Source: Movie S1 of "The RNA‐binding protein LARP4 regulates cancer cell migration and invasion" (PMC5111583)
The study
The authors use siRNA to lower LARP4, a La-related RNA-binding protein that also binds the poly(A)-binding protein, in human cancer cell lines that migrate mostly as single cells, and examine cell shape and behaviour.

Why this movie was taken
It is a random motility assay of MDA-MB-231 human breast cancer cells on collagen-coated wells. Three panels side by side, labelled in the frames: siControl (non-silencing control siRNA, left), LARP4-2 (middle) and LARP4-4 (right), two different siRNAs targeting LARP4. The images are greyscale with no fluorescent marker described. Cells were starved in 0.1% serum, then given medium with 1% serum just before filming, which began about 72 h after siRNA transfection. 10x objective, one frame every 10 min for about 16 h; the printed clock (h:min:s) runs from 00:00:00 to 15:50:00. Playback 9.6 frames/s. Scale bar 50 µm.

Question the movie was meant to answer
How do cells treated with each LARP4 siRNA compare with control cells in their shape and movement over time?

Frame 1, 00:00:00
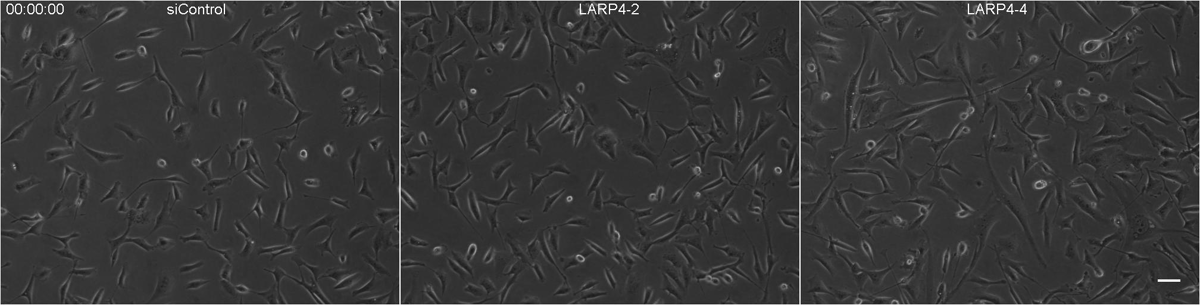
MDA-MB-231 cells are mesenchymal breast cancer cells that crawl singly. From other work, they extend actin-driven protrusions, grip collagen through integrins, and use actomyosin contraction to pull the body forward and release the tail; serum factors stimulate this cycle. LARP4 binds poly(A) RNA and poly(A)-binding protein and protects mRNA tails (PMC7413741), so its loss could act indirectly, by changing which proteins the cell makes. It also binds the actin cross-linker filamin A, and lowering it sped the migration of HEK293A cells (PMC10164935), so a more direct cytoskeletal route is possible. The experiment asks whether depletion alters shape and random migration once serum is raised to 1%.

With about 72 h since transfection, any shape change should already be established, and the cells do differ at time zero. Control cells are mostly short spindles, a few with longer processes. LARP4-4 cells include many more stretched ones, some drawn into thin tails several cell bodies long, alongside a few very broad, flat cells. LARP4-2 cells look intermediate, with scattered long processes. Long tails could reflect stronger protrusion or failed rear retraction, which one frame cannot separate. Both knockdown fields are also more crowded, which could itself affect shape. Scattered rounded, refractile cells in all three could be dividing, loosely attached or dying.

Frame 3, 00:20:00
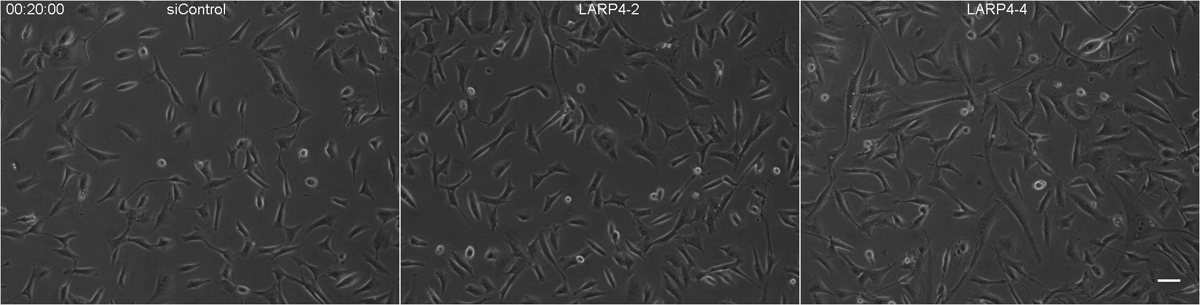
Twenty minutes is short for cells that, in other studies, crawl at only tens of micrometres per hour, and most cells in all three conditions keep their shape and neighbours. The interval therefore cannot rank motility, nor show a clear response to the serum increase.

The extreme shapes under LARP4-4 are not momentary stretches: most of the very long cells keep their span. They are not frozen, however. One of the longest already draws in its free tip by about 16 µm, while its other end stays put, so rear retraction is under way in that cell. Holding such a shape probably needs firm attachment at both ends and a supporting cytoskeleton, with tension working against it. A control cell likewise pulls in much of a long, thin process, so retraction is not particular to knockdown.

The clearest local change is in one rounded LARP4-4 cell, whose smooth outline becomes lobed by 20 min, with small bulges beside it. This could be membrane blebbing, where actomyosin pressure pushes out the surface, in a dying or weakly attached cell, or the end of a division. No pair of respreading daughters is visible yet.

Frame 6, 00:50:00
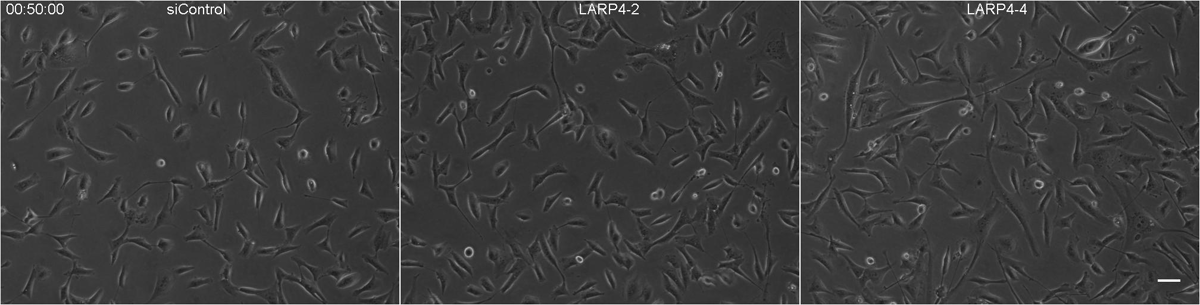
Cells in this interval are adjusting their attachment more than travelling. A rounded control cell re-adheres within 30 min: its refractile ring becomes angular and then a flattened spindle with pointed ends. One rounded LARP4-4 cell also loses its halo and flattens, and a LARP4-2 cell appears to do the same. Spreading like this probably combines new integrin contacts with actin-driven extension. It shows that some rounded cells were viable, and that LARP4 depletion does not prevent spreading in every cell. Whether they had just divided is unclear.

Control cells also shorten. One spindle draws in the tip of a long process, and another pulls its body into a more compact shape while a thin thread still joins it to its neighbour. Actomyosin contraction with partial release of adhesions would explain this. The longest LARP4-4 cells differ among themselves: most keep their length, but the one already retracting continues, its tip about 30 µm back from where it began 50 min earlier. Very long LARP4-4 cells can therefore release and draw in an end, so their shape does not by itself show a block of retraction.

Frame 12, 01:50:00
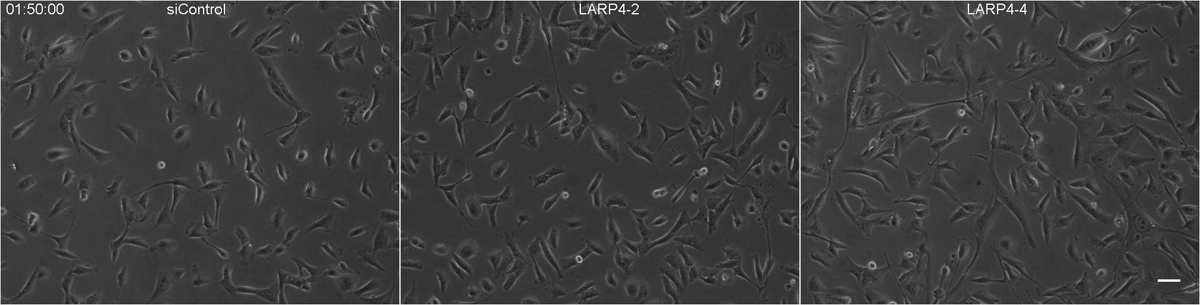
Rounded cells in both knockdowns keep rejoining the adherent population, which strengthens the earlier view that many were viable and only temporarily detached or rounded. One LARP4-2 cell loses its refractile ring over about half an hour and ends as a low, angular cell. A LARP4-4 cell first becomes irregular, then flattens and puts out small projections. Integrin contacts and actin-driven spreading probably power both, so LARP4 depletion does not abolish this step. Neither cell was seen dividing beforehand, and some rounded cells remain.

Contraction also persists: an elongated LARP4-2 cell gradually shortens into a compact, refractile body beside a flat neighbour, presumably through actomyosin pulling with loss of attachment at its ends. The long LARP4-4 cell that has been drawing in its tip keeps doing so, about 50 µm in all by 01:50. Its pace, near 27 µm per hour, is steady and not a sudden snap, which suggests continuous pulling against adhesions that turn over.

A nearby LARP4-2 spindle keeps its thin tail throughout the hour, and other very long LARP4-4 cells hold their span. That fits stable rear adhesion, but a long control cell also stays extended, so persistence alone is not specific to knockdown. Most cells in all three conditions move little, leaving motility unranked.

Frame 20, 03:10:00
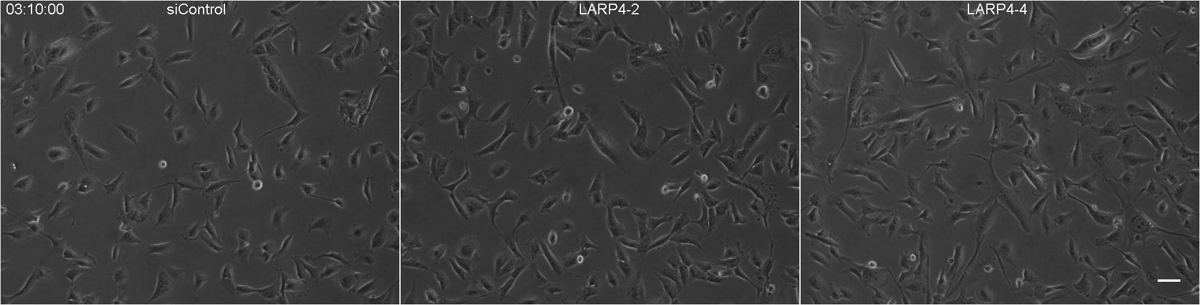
Cells in the control and in LARP4-2 now round up while already attached, the reverse of the respreading seen earlier. One LARP4-2 cell in a small cluster draws into a bright, smooth sphere between about 02:20 and 02:40, and a control cell in a chain does so at about the same time. Both are still round at 03:10. Such abrupt rounding, probably cortical actomyosin tension with adhesion release, suits entry into mitosis, but no daughters have appeared, so detachment remains possible.

Other LARP4-2 cells remodel more slowly. A broad, flat cell lengthens and narrows as its free end advances; a small spindle meets a neighbour and spreads into a branched shape; a thin spindle beside a rounded cell shortens and thickens. Protrusion and retraction therefore both still work after this knockdown.

They work under LARP4-4 too. The steadily retracting long cell has drawn in its tip by about 90 µm since the start, leaving a shorter, broader body, and a spindle joined end to end with a flat, granular cell has come free of it by 03:10. Several other long LARP4-4 cells keep their span, as does a long control cell, so stability varies from cell to cell.

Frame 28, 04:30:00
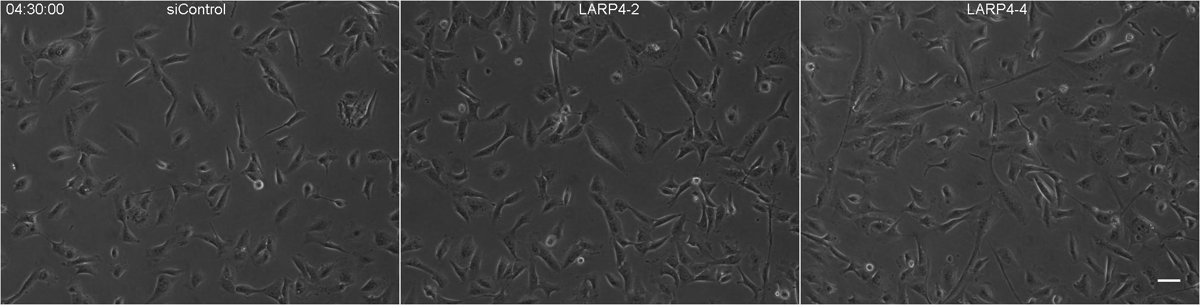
LARP4-4 cells clearly break contacts and retract here, which argues that this siRNA does not block rear release in general. One elongated cell joined to a neighbour by a thin process separates from it between 03:20 and 03:40, then contracts into a compact, angular body. Nearby, a spindle draws in its long tip over the same half hour. A longer diagonal cell stays stretched until about 04:00, then shortens as one end pulls in. Even the longest cells do this: the one retracting since the start keeps shortening and broadens, and a very thin cell stretched across the field lets go of its far end by 04:30, which leaves it about 180 µm long. Adhesion release under actomyosin tension probably explains these steps. Other very long LARP4-4 cells still hold.

In LARP4-2, the sphere beside a long-tailed cell lengthens at 03:40 and is two refractile bodies by 03:50, which stay paired. Cleavage a little over an hour after rounding fits mitosis and cytokinesis, although the pair has not yet spread. The rounded control cell is still round after nearly two hours, longer than mitotic rounding typically lasts in many human lines, so delayed mitosis or detachment becomes more plausible.

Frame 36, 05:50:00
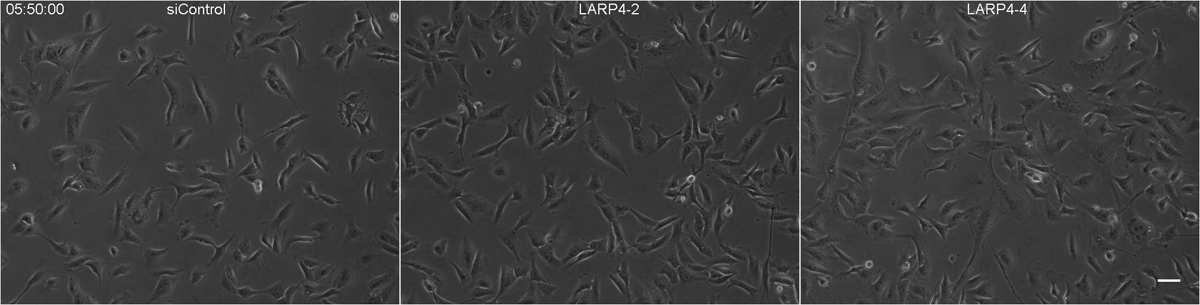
Very long LARP4-4 cells can reel themselves in. The thin cell that let go of its far end by 04:30 draws in that tail, halving from about 180 to 90 µm by 05:50 and ending as an ordinary spindle; a small refractile knot travels with its trailing end. A broad, pointed cell beside it draws in towards an oval. Both fit adhesion release under actomyosin tension. Another elongated LARP4-4 cell rounds abruptly between 05:20 and 05:40, while other very long cells still hold their span.

In LARP4-2, the paired bodies beside the long-tailed cell lose their halos one after the other by 05:50, as daughters respreading would. The tailed cell itself shortens and broadens, so this long process is retractable. A narrow spindle rounds into a small refractile body by 04:50–05:00, elongates again by 05:20 and ends as a single narrow rod, which suits brief contraction and re-adhesion more than division. Another LARP4-2 sphere, set against a flat cell, collapses between 05:40 and 05:50 into a granular patch, perhaps dying.

The control sphere turns two-lobed only at 05:50, over three hours after rounding, compatible with a delayed division or blebbing. Broad LARP4-2 cells barely travel, so motility remains unranked.

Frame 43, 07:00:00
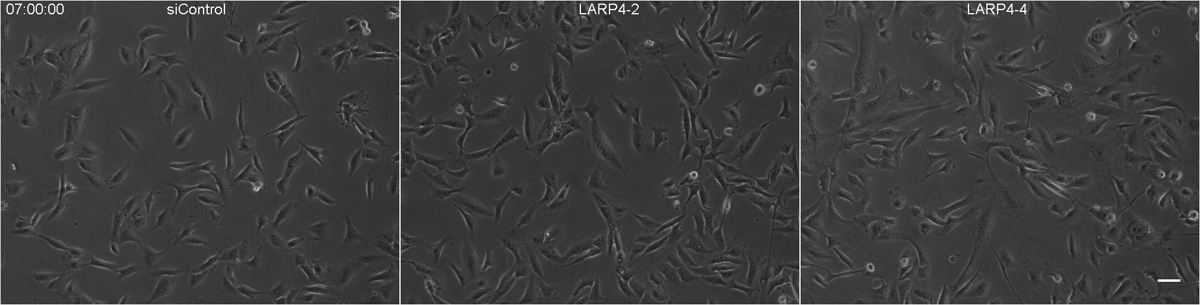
Control cells divide here. The control sphere that turned two-lobed at 05:50 is two separate round bodies by 06:00, joined side by side, and one of them flattens over the next hour while the other stays refractile. Its rounding of about three hours therefore ended in cleavage, so it was a delayed mitosis and not simply detachment. A second control cell rounds by 06:10 and cleaves by 07:00, about fifty minutes later, so mitotic length varies widely even without knockdown.

The LARP4-4 cell that rounded between 05:20 and 05:40 does something different. It stays spherical to about 06:20, lengthens into an oval by 06:40, and by 07:00 is one narrow spindle again, with no second body. An hour round without daughters fits reversible contraction and re-adhesion; a failed cytokinesis is possible but nothing here reports it. Another LARP4-4 cell rounds by 06:10 and stays round, becoming granular, while a third shrinks into a small, bright sphere, perhaps a detaching or dying cell.

Long LARP4-4 processes joining neighbours, and a very flat cell beside them, barely change, so those attachments stay stable while nearby cells remodel. Motility remains unranked.

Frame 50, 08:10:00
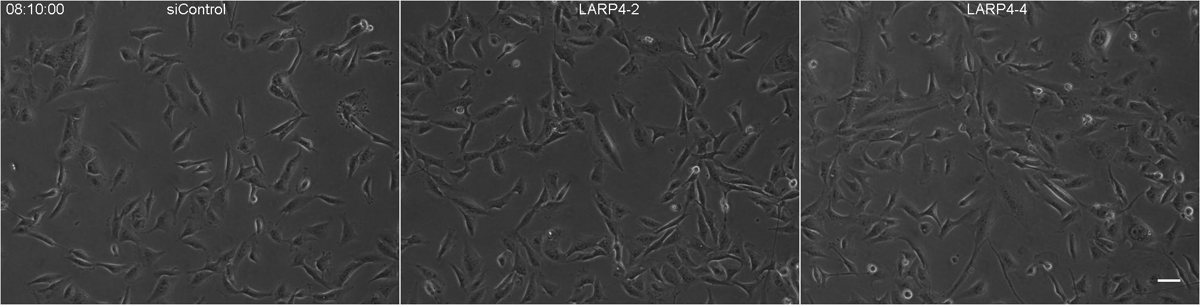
LARP4-2 cells keep some attachments under strain while others contract. A refractile spindle suspended by threads between neighbours draws into a nearly round body between 07:00 and about 07:40, then lengthens and turns irregular again by 08:10 without visible daughters. Cortical actomyosin tension probably rounds it, while the threads may be retraction fibres or adherent tails. Nearby, a straight, very thin process several cell bodies long survives the whole interval, so its end attachments probably hold under tension. Long, stable processes are therefore not limited to LARP4-4. Another LARP4-2 cell rounds at the edge of a cluster by 07:40.

In LARP4-4, the very large cell keeps its thick, refractile side and does not flatten. Its margin draws in on either side of one persisting foot, which is left as a point, as adhesive sites that outlast the membrane between them would produce. The LARP4-4 cell that re-elongated by 07:00 stays a long, narrow spindle, and many long neighbours hold their span. Control cells also form a long, curved process or chain, so elongation is not knockdown-specific; the second daughter of the slow control division is still round. Most bodies travel little, leaving motility unranked.

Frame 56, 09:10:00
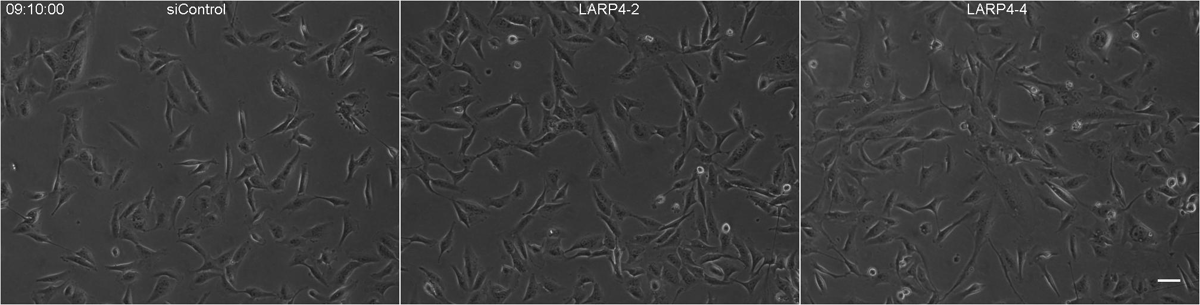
LARP4-2 cells can release a strained attachment and recoil, as the refractile cell suspended by threads in the last note now shows. It stays stretched between its threads to 08:30, and by 08:40 the thread to the neighbouring cell chain has gone, leaving a teardrop that still points toward the lost contact. By 08:50 it is a smooth, bright sphere, and it shifts about 35 µm by 09:10 toward the flat cell on its other side. The quick loss of the thread followed by slower displacement suggests that adhesion failed under actomyosin tension and the remaining attachment pulled the body along. Mitotic rounding would loosen adhesions in the same way, so entry into division and simple detachment both remain open.

Other LARP4-2 spheres stay round throughout, and one more cell rounds by 09:10; the straight, thin process nearby persists, so release is selective. Control cells flatten too: two refractile bodies seen at 08:10 lose their halos, one of them the second daughter of the slow division, so both its daughters respread. LARP4-4 cells gain some rounded profiles, while several very long ones hold their span. Motility remains unranked.

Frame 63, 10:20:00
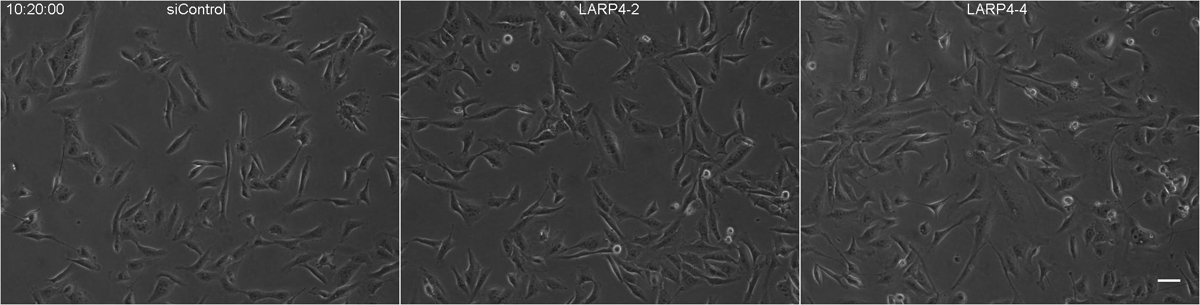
The LARP4-2 cell that recoiled earlier turns out to have been entering mitosis. It stays a smooth sphere from 08:50, lengthens slightly at 10:10 and is two abutting round bodies at 10:20, about ninety minutes after rounding, which fits cytokinesis. The lost thread was thus probably part of mitotic rounding, when cells loosen their grip. Another LARP4-2 spindle shortens to a sphere by about 10:00, and other spheres stay round, so delayed mitosis or poor attachment remains possible there.

LARP4-4 cells contract, divide and crawl. The refractile spindle that rounded once before shortens to an oval by 09:40 and a sphere by about 10:10–10:20, its second such contraction, with no daughters. One of two neighbouring round LARP4-4 cells pinches into two at 09:50, and the bodies draw apart along a beaded strand by 10:20, fitting division. Just below, another rounded cell breaks up into small, bright beads, through violent blebbing or death. A long-tailed cell pulls its body slightly away from a neighbour's process while its far end broadens and advances, so this elongated shape can accompany slow movement and is not simply failed retraction.

Most control spindles shift little, and motility remains unranked.

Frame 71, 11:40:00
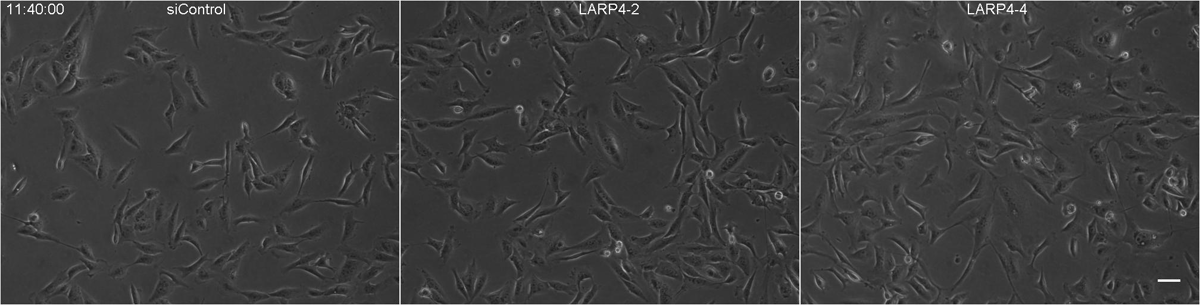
LARP4-2 cells complete divisions here. In the pair formed at 10:20, one body loses its halo and puts out short projections by 11:30–11:40 while the other is still refractile, as daughters respreading one after the other would. A nearby sphere, round since about 10:00, cleaves into two by 10:50. A third stays round. A different LARP4-2 cell, linked to the tip of a long neighbour, lets go between 10:50 and 11:00 and reappears as a sphere about 40 µm away against a cluster; it drifts back about as far by 11:40. That suggests weak attachment, whether or not it is entering mitosis.

In LARP4-4, the sphere formed at about 10:10 turns lobed at 11:00 and then dimmer and irregular without clear daughters, so respreading or blebbing fits. A wedge-shaped neighbour flattens and elongates by 11:10, and narrow spindles emerge beside the lobed cluster, in keeping with daughters respreading there. The long-tailed cell's body moves about 20 µm farther the same way as before, toward its curved process, so its slow advance is sustained while the opposite tail lengthens across the gap behind it.

Most control cells shift little, and motility remains unranked.

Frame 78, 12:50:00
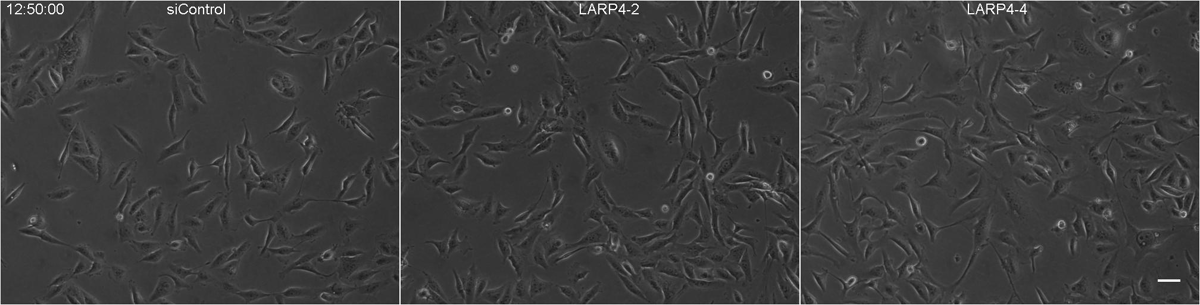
The long-tailed LARP4-4 cell keeps pulling its body toward its curved process, another 12 µm or so, becoming shorter and more refractile while the opposite tail still spans the gap. This supports contraction between two anchored ends: actomyosin probably gathers the body, while the rear adhesion is not seen to release.

Nearby, a rounded LARP4-4 cell in a crowded cluster loses its halo between 12:00 and 12:20, leaving flattened, elongated profiles, so respreading remains intact. Another stays refractile and ends smaller as its flat neighbour separates from it, which fits poor attachment or death better than recovery. A third rounds by about 12:00 and stays a single oval or round body against a flat cell, so no division is seen.

One LARP4-2 sphere, round since about 09:10, pinches into two at 11:50. The bodies stretch into a wavy, refractile string by 12:10 and draw back into two round bodies by 12:30, as daughters blebbing strongly after a slow mitosis would. Another LARP4-2 sphere stays round throughout. New spheres appear in all three conditions by 12:30–12:50, possibly mitotic entry, so rounding is not knockdown-specific. Most bodies shift little, and motility remains unranked.

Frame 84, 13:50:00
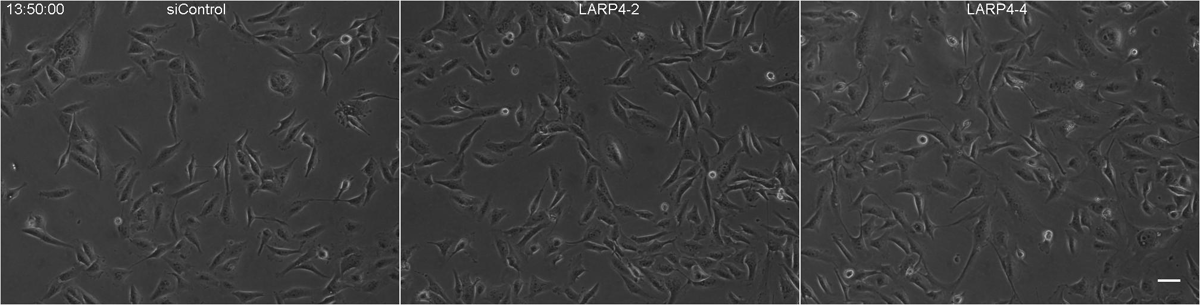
LARP4-4 cells can pass quickly through a contracted state. In a crowded cluster, a slender spindle shortens by 13:00, becomes a refractile oval by 13:10, then flattens into an angular body by 13:20 and stays low. Twenty minutes with no clear daughters fits actomyosin contraction and renewed adhesion better than mitosis. Just below, two cells that already lay side by side at 12:40 draw apart until a narrow neck joins them by 13:30–13:50. No sphere was seen to cleave there, so a strained contact between neighbours is likelier than a bridge between daughters.

An isolated LARP4-4 sphere becomes lobed, then compact again without spreading, favouring blebbing or poor attachment over completed division. The refractile spindle, apparently the long-tailed cell from earlier, holds its position and rear tail, so its advance has stalled between anchored ends.

In LARP4-2, one body of the pair that cleaved at 11:50 loses its halo at 13:50 while its partner stays round, so at least one daughter is spreading. Other spheres stay round, and a control cell rounds by about 13:30, possibly entering mitosis. Motility remains unranked.

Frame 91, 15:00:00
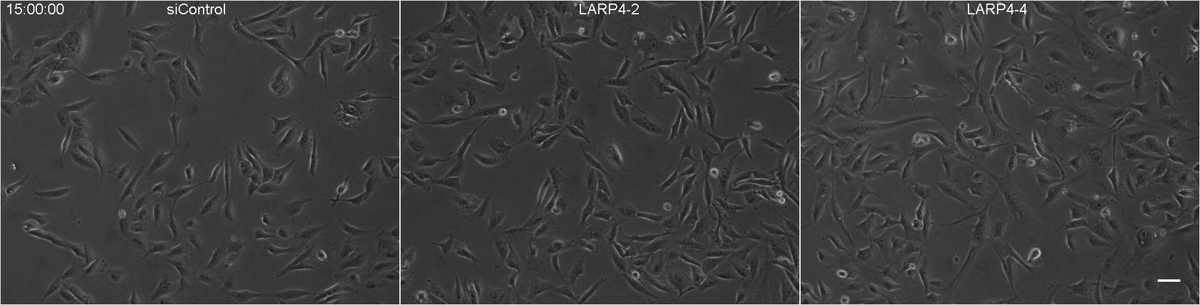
The long-tailed LARP4-4 cell reverses. Its body, stalled for an hour, moves back about 20 µm between 13:50 and 15:00, and the process it had been approaching is pulled straight and taut. The opposite tail still spans the gap as a thin thread, so the body probably shifts when tension between two anchored ends tips the other way.

A LARP4-4 sphere formed by 12:50 cleaves at 14:20, about an hour and a half later; the two bodies bleb and stretch to 14:50 and look like a doublet at 15:00, fitting cytokinesis. The two cells joined by a narrow neck come apart between 14:00 and 14:20, probably a contact failing under tension. A small LARP4-4 sphere at the cluster's edge, round for over two hours, loses its roundness at 13:50–14:00 and lies flat by 14:20, so long rounding can be reversible. An isolated sphere drags a dim appendage, draws it in by 14:40, then turns lobed without spreading, favouring blebbing or poor attachment.

The control cell near the top edge, round before 14:00, becomes a pair by 14:40, probably dividing. Another control cell rounds by about 14:50, while several LARP4-2 spheres stay round. Motility remains unranked.

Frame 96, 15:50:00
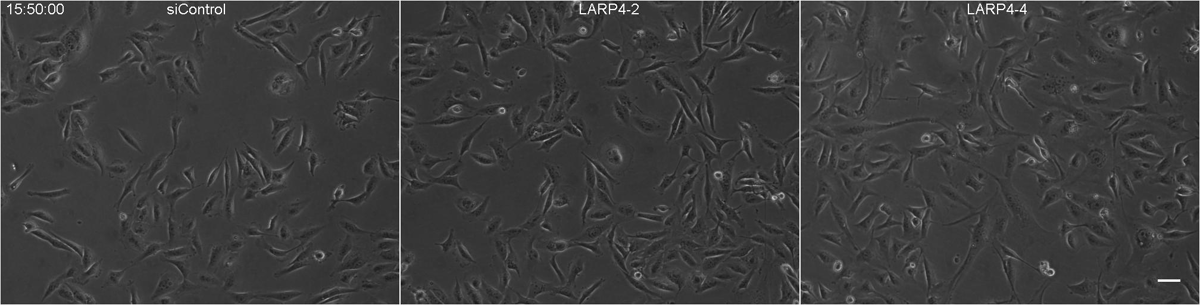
A LARP4-4 sphere abandons whatever adhesion it had: it pulls in its dim appendage by 15:10, shrinks slightly, then breaks abruptly between 15:20 and 15:30 into refractile lobes that shift but do not spread. This favours violent blebbing, possibly apoptotic, with actomyosin pressure pushing membrane outward; a faulty division is less likely but not excluded. Nearby, a narrow, refractile LARP4-4 profile shortens from 15:20 into two oval bodies in line. One of the doublet's bodies is no longer refractile at 15:50, perhaps having flattened.

The long-tailed LARP4-4 cell now loses its straight process. As the body keeps moving back, the process thins to a thread by 15:30 and has almost vanished by 15:50, leaving a dark stub where it was anchored. The rear thus fails by stretching and apparent severing while the adhesion holds. Other long-tailed LARP4-4 cells keep their processes. A refractile LARP4-2 spindle widens into a flatter body, showing renewed spreading.

Across the movie, LARP4-4 shows more extreme elongation than control, present from the start; some of these cells persist and others shorten. LARP4-2 shows this less clearly. Protrusion, retraction and division persist under both siRNAs; ranking motility needs cell tracking.

